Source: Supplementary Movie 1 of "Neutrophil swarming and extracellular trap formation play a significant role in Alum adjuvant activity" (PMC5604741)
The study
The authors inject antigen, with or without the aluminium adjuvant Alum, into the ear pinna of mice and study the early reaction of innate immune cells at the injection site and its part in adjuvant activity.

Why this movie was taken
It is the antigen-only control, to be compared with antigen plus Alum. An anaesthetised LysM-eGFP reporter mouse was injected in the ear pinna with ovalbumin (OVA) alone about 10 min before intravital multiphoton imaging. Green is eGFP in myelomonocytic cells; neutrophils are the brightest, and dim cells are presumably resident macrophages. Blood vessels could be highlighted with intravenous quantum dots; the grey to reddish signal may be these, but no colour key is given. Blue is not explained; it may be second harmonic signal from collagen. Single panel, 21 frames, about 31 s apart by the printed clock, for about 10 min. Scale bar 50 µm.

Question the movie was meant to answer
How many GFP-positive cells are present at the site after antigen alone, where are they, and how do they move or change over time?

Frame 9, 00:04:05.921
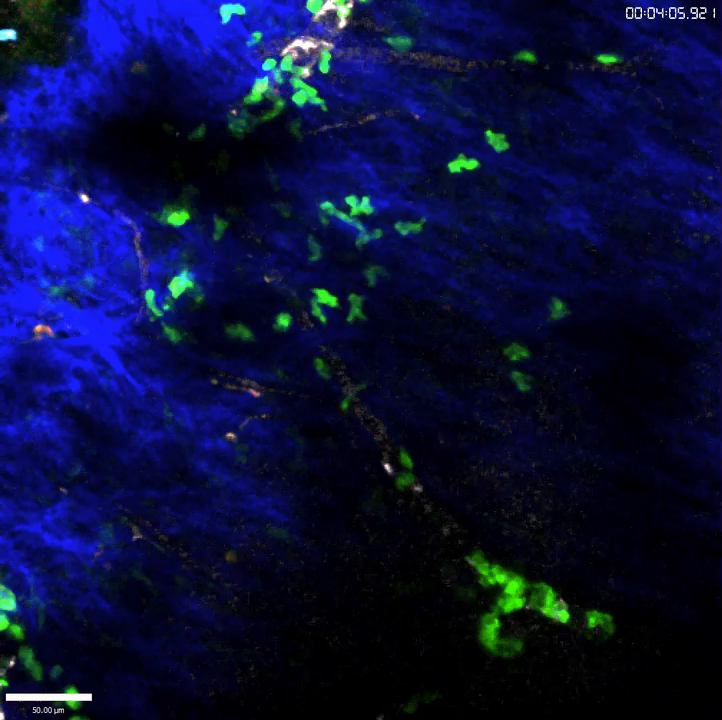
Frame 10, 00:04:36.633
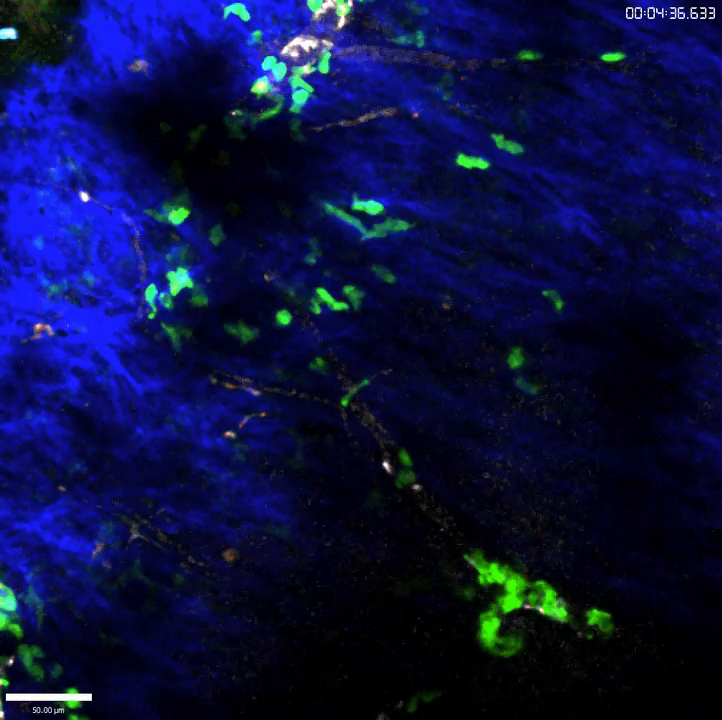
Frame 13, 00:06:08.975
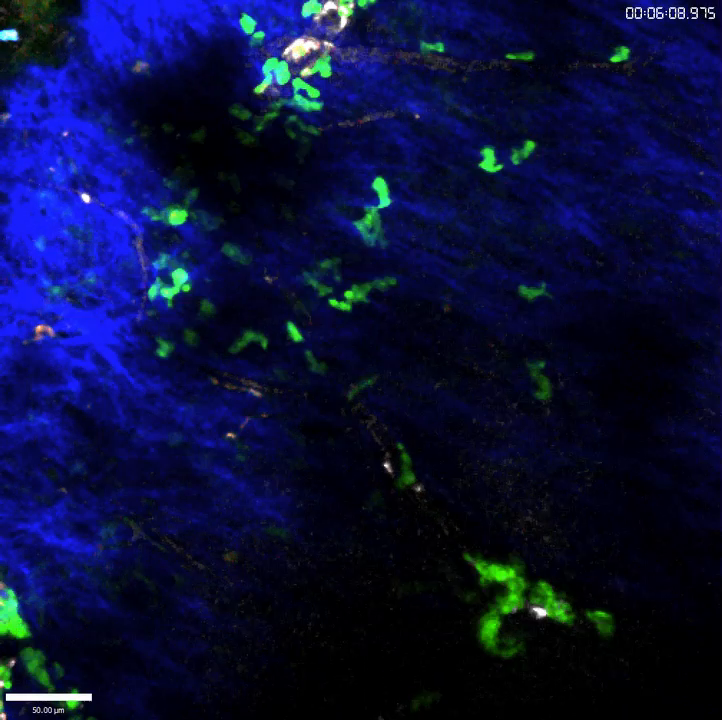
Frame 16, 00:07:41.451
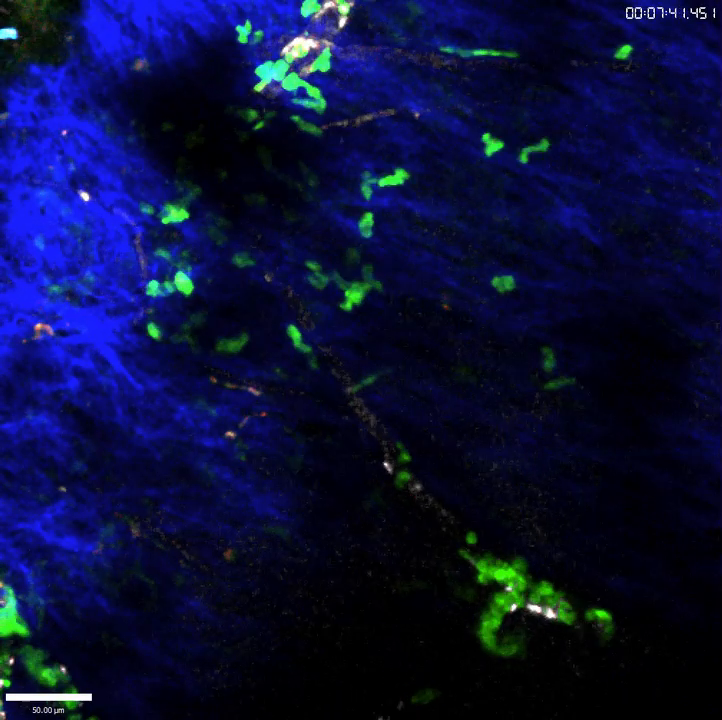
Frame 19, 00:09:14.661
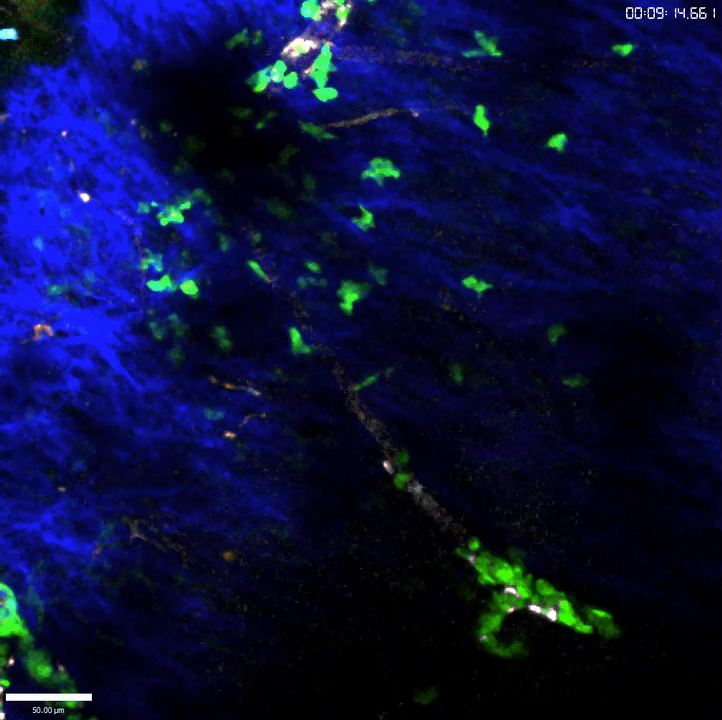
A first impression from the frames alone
Non-GFP bright material builds up inside the anchored leukocyte clump. Seen: a fine bright line appears in the crook by frame 10, thickens by frames 13-15, and is an elongated beaded deposit by frames 17-21. Growth continues through both fading and return of the vessel tracer. Inference: tracer could be trapped in a narrow lumen between adherent leukocytes, taken up by them, or caught in a small platelet or fibrin deposit. A microthrombus-like event in an antigen-only control would matter for the comparison with Alum, but no platelet or fibrin label is present.

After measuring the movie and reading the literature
Bright material appears inside a white-cell clump
In one mouse ear injected with antigen only, bright material coloured much like the blood-vessel dye appeared and spread within minutes in one clump of white blood cells on a small vessel; it may be dye collecting there, but a change of focus is not excluded and nothing in the movie shows a blood clot.

Two tests that would decide this cannot be run: no z-stack is available to exclude a focus change, and no raw channel, spectrum or label identifies the bright material. What follows is one event in one antigen-only movie.

A clump of bright LysM-GFP cells, probably neutrophils, lies on a small tracer-bearing vessel. Non-green bright material does appear in it, as the first reader said. It is strong in red and blue, which the green cells are not. A 2 µm seed in frames 8-9 becomes a 15 µm strip by frame 11 and a 21-23 µm strip by frames 16-21; strip area rises from about 50 to 124 µm² from frame 11 to 21. Two further lasting foci appear beside it. Brightness is clipped, so only area is used.

An earlier patch on the arm faded first, and the new strip later reached that same spot. Neutral area in the clump goes 60, 27, then 191 µm². This, the tissue change at top left at onset, the shrinkage of two reference spots, and steps in frame brightness at frames 10, 14 and 18 all speak for an optical contribution. Against a purely optical cause, tissue beside the clump changes no more at onset than in neighbouring intervals, two spots and the top mass hold, and the growth persists after each step. A search of the whole field gives nine new objects; only the main strip clearly stands out.

The best reading is tracer collecting at this clump. Its colour is close to vessel tracer, with slightly less blue, and Methods name vessel quantum dots. Whether it sits in pockets, leaks, or enters cells is untested. Vessel tracer halves at frames 6-7, is lowest in frame 14 and partly recovers by frame 18, but the largest growth step falls at that minimum, and the first drop coincides with a frame-wide step. I therefore claim neither a flow change nor a link. A microthrombus is possible, with no label to support it.

Neither Alum movie that can be compared repeats the event. Movie 4's swarm core brightens but has its bulges from the start; Movie 2's is flat.

The paper does not mention it, and Fig. 3a appears to show the same clump without vessel tracer. The nearest opened paper describes neutrophil-led nanoparticle microleaks and wall clusters in tumours; related lung quantum-dot clusters and local muscle leaks are known. If the signal is tracer, only the skin setting and the packed clump are new. The value is mainly a caution about interpreting tracer and antigen-only controls.

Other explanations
1. Focus or tissue movement bringing existing bright material into the section (about 23%). For: blue mean falls 68 -> 57; top-left blue tiles drop to r 0.50-0.56 at frames 9->10, the onset; an older patch fades first and signal later returns at the same place; two reference spots shrink; GFP at the left edge rises 65 -> 350. Against: blue correlation near the clump at 9->10 (0.78-0.84) matches neighbouring intervals (0.77-0.89); two spots and the top mass hold; the strip enlarges and divides over minutes. Decisive test (z-stack) cannot be run.
2. Platelet/fibrin aggregate holding tracer (about 12%). For: leukocyte-packed vessel; tracer dims, and beyond the clump stays near zero. Against: no platelet or fibrin label; tracer in the main vessel partly returns while the deposit persists, arguing against lasting block there.
3. Autofluorescent or dying cell, or dyed DNA (about 7%). Sytox orange is in the Methods for other experiments and shown red. No cell is seen crawling in, but a non-GFP cell arriving from another depth would be missed.
4. Display or compression artefact alone (about 3%). For: steps at frames 10, 14, 18 match frame-wide brightness steps. Against: signal persists between steps and is local. GFP bleed-through does not fit: equally bright GFP cells have little blue, though clump GFP does rise 408 -> 476 between frames 15 and 18 within an overall fall 553 -> 443.

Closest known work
NEAREST, opened: PMC10674452. Tumour intravital imaging: liposomes follow a neutrophil out of a vessel and build a growing local microleakage without uptake; PLGA and magnetite particles cluster at vessel walls or enter neutrophils. Same: local nanoparticle spots growing over minutes at a vessel, with neutrophils. Differs: tumour, particles of about 100 nm, single neutrophils. Left as new: only the setting (antigen-injected skin, a packed clump), if the signal is tracer.
PMC11615809, opened: amine quantum dots (655 nm set) form immobile clusters in lung microvessels, recruit neutrophils, slow flow. Differs: lung; clusters appear soon after injection.
PMC5976979, opened: local, transient dextran leak from part of a cremaster venule in fMLP inflammation. Differs: dextran leak, no clump.
PMC9672103, PMC9827561: abstracts only: neutrophil exit hotspots.
PMC5604741: source, opened; not reported.

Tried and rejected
- Lateral drift, global gain and GFP bleed-through as sole causes: rejected.
- Growth from nothing: corrected, an older patch on the arm fades first.
- Vessel dimming as a flow change: not established. The drop at frames 6->7 coincides with frame-wide rises in blue and GFP, so optics or encoding may contribute; shading alone does not fit, since flank blue rises 28 -> 34. The upper segment loses blue (104 -> about 55) and is unusable; the top vessel also declines, 33 -> 17.
- Link between deposit growth and tracer return: dropped; the largest area jump is at the tracer minimum.
- Unique de novo object: narrowed to the main strip, as one unrelated hit (50 px) exceeds the smallest focus.
- The same search in Movie 4 gave about 20 hits in GFP/collagen overlap; not used as a count.

